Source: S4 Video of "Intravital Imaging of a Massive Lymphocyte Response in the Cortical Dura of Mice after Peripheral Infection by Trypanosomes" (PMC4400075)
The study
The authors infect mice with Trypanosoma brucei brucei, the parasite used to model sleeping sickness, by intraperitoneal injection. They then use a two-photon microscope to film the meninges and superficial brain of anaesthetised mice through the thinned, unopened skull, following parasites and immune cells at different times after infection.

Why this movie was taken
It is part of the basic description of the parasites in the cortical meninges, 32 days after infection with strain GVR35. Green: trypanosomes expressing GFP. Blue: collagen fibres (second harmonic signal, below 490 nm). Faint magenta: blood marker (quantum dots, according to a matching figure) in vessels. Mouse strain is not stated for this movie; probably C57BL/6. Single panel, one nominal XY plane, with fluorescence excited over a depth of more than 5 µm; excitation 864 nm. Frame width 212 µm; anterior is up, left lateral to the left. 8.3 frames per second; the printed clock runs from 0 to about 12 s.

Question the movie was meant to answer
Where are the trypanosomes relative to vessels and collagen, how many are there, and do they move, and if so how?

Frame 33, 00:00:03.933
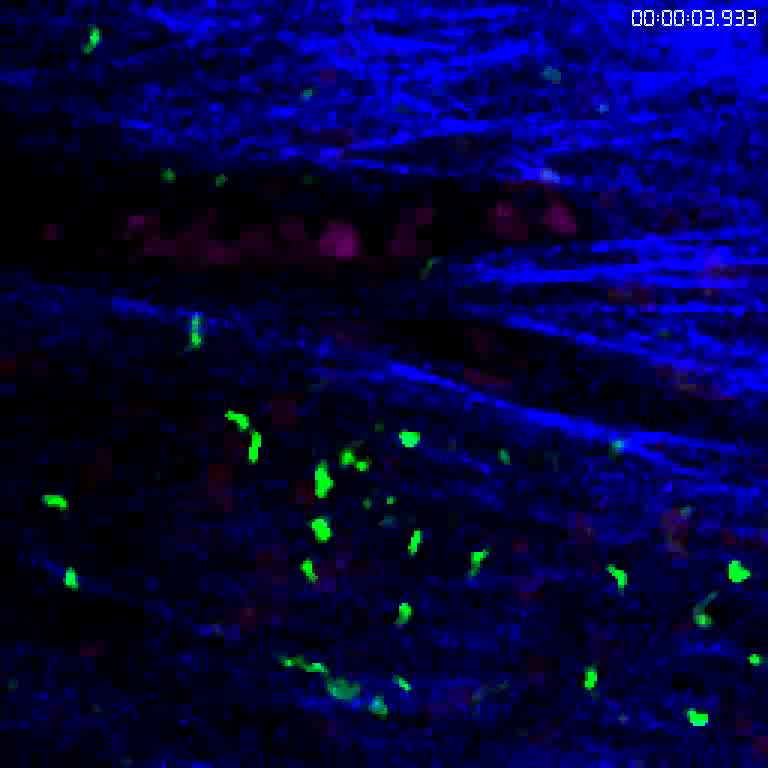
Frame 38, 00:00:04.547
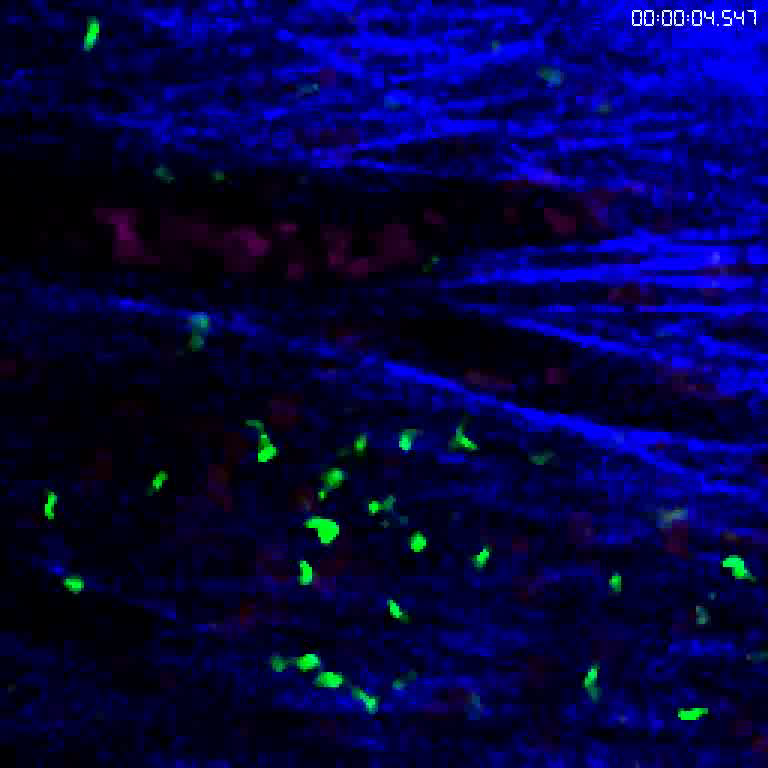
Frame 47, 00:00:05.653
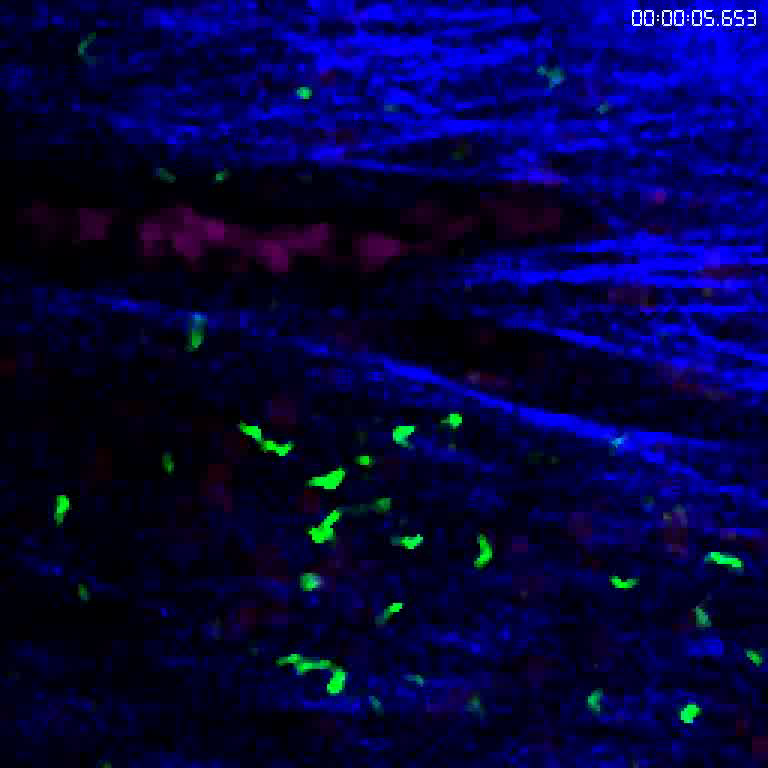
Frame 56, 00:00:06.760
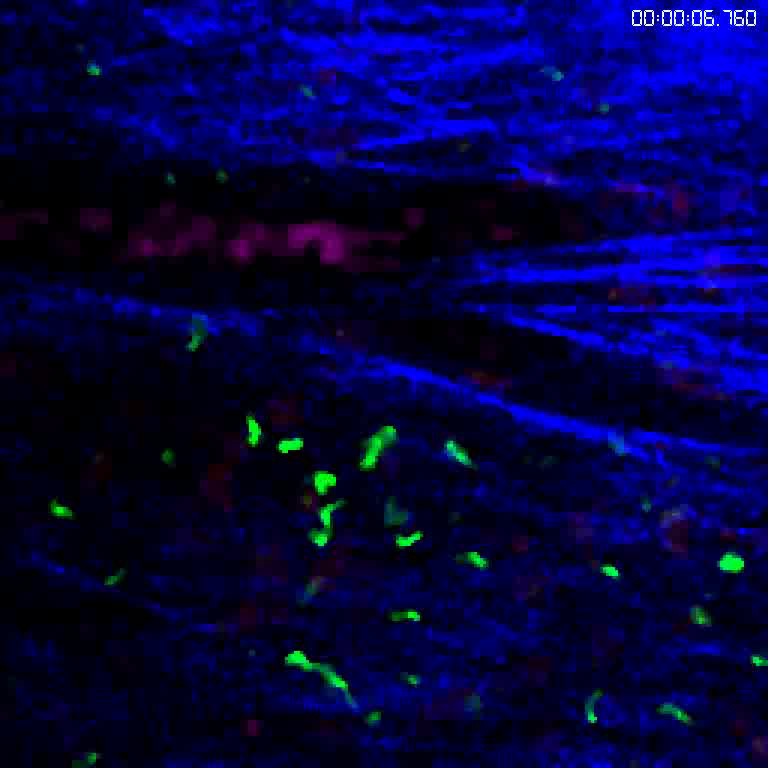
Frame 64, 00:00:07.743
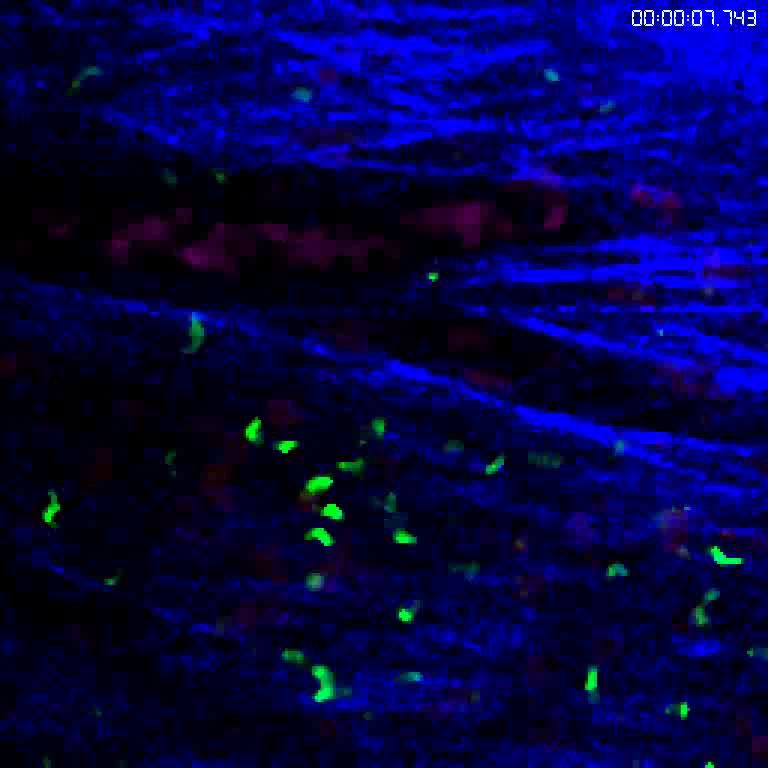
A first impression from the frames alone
Stop-hop-stop: a parasite holds one site, relocates by about 10 µm, then holds a new site. Seen: a profile keeps roughly one position from about frames 29 to 45, and one is near there earlier too. By about frames 51-54 a similar profile lies about 10 µm toward the animal's right, and it stays near there until frame 99 while still changing shape. Inference: if this is one cell, movement is neither steady swimming nor permanent attachment but hopping between cages or temporary anchor points, with dwell times of seconds and a hop under about 1 s. The notes record a 9 µm faint transit on this side but not the long dwells before and after. This would link the writhing majority and rare runners as two states of the same cells.

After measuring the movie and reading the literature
Parasite shuttles within a tiny patch of dura
One trypanosome in the membrane over a mouse's brain lingers for seconds, crosses about 10 µm in roughly half a second and lingers again, but it had already been near the second spot and later half returned, so it shuttles within a small patch rather than hopping one way.

Bloodstream trypanosomes beat without rest, so the question is what a beating parasite does in the packed dura. Three tests could not be done and limit everything below: depth-resolved identity through the faint crossing, visible attachment, and enough events for dwell times.

The reader saw one parasite hold a spot, relocate by 10 µm and hold again. That much is there, once. In frames 30-46 its centre varies by 0.6 µm left-right; over about 0.6 s it crosses about 9.5 µm rightward, reaching 38 µm/s in one interval; it lingers through frame 78. Nothing drifts and no frame repeats.

The rest needs correcting. The profile starts beside the 'new' site, moves left in frames 1-7, and makes another trip halfway back in frames 79-89. It crosses its midline four times inside 15 µm. This is shuttling, not departure. The first site also creeps 5 µm, which argues against a fixed anchor.

It is probably one cell. Signal falls several-fold in transit and frame 48 shows two faint pieces, but they lie 6 µm apart on one path and no second cell shows at either site. A swap at this crossing is not excluded.

Is it two-state? Undecided. A pulled random walk fits badly. My first box model fitted well but was more persistent than the data. Matched properly, a swimmer that rests at the walls fits if position noise is negligible and fails on step kurtosis at 0.5 µm noise; bouncing walls fit worse. So lingering is real; its cause is untested.

It is not the rule here. A fixed dwell-hop-dwell rule finds 2 of 28 tracks, and pooled steps are only slightly heavy-tailed. It is not unique either. In S6 one parasite holds for 4.2 s, runs 27 µm between collagen bundles in 2 s and holds for 3.7 s. In S7 one moves between three places roughly 20-25 µm apart beside a vessel (no timing).

The paper already reports localities under 30 µm with occasional abrupt displacements, and measures excursions. Fig 11B appears to plot this very cell as disconnected fragments (inference). Beat reversal in collagen (PMC3499580), mode switching in compact tissue (PMC6759355) and bacterial hop-and-trap (PMC6502825) are published. What remains is small: the timing of pauses and crossings in two cells in living dura.

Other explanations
1. True two-state hop-and-trap between cages or temporary anchors, about 25% (raised after). For: tests against bouncing or pulled walkers; one fast crossing; stop-run-stop in S6. Against: only 2 of 28 tracks pass the hop rule; the first site drifts 5 µm; x of about 24.5 is also used; a wall-resting one-state swimmer is not excluded. No dwell-time distribution can be made from so few events.
2. Cell swap, one leaving the section as another rises, about 8-10%. For: signal falls 5-7-fold at frames 47-50 and frame 48 shows two pieces. Against: the pieces lie on one path 6.3 µm apart, as two in-focus parts of an arched cell would; no second clear cell at either site; the other three crossings stay visible. Not excluded for this crossing: this was a stated refutation and needs 3D recording.
3. Drift or stage jump, <1%: collagen fixed.
4. Writhers and runners as two states of the same cells: not shown for this movie. S6 shows 1 cell doing both; that is all.

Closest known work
NEAREST: PMC4400075 (source; passages and figures opened): same movie, same confinement and abrupt displacements. Left as new: only the timing of dwell and crossing in 1 cell here, plus 1 timed cell in S6.
PMC3499580 (Heddergott 2012, passages opened): T. brucei in collagen or narrow pillars reverses its beat and backs out. In vitro; a possible mechanism, not tested here.
PMC6759355 (Dóró 2019, passages opened): T. carassii in zebrafish alternates directional and non-directional swimming with tissue compactness, reverses at obstacles, anchors by its posterior end for seconds. Other species and host.
PMC6767366 (Alfituri 2018, passages opened): mouse skin, static and directional T. brucei tracks.
PMC10651106 (passages opened): mean speeds of about 25 µm/s in lymph nodes; no hop analysis in those passages.
PMC6502825 (Bhattacharjee and Datta 2019, passages opened): hopping and trapping of E. coli in porous media, traps up to about 40 s, mean hops 2-3 µm. Same idea with full statistics, in bacteria.

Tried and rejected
First tracking lost about 11 frames because its cutoff cut the cell; redone with none missing. My first box model was too persistent and made the one-state case look stronger than it is; a check replaces it. Population tracking: 447 tracks, only 27 of at least 50 frames, linking errors in the crowded centre, so no population dwell or hop distribution is claimed. 3 of these 27 tracks reach p < 0.05 for bimodality against about 1.4 expected, and one of the three (26) is a fragment of this cell. Heavy-tailed steps in about ten tracks may be shape change or mis-linking; pooled van Hove excess kurtosis at 0.5 s is only 0.48. Positive control: bimodality flags the S6 run (p 0.0035), though its step kurtosis does not (p 0.14); the neighbouring pivoting cell is not flagged (p 0.36). Cannot be run here: depth-resolved identity, anchoring, long dwell statistics. S9 too slow.

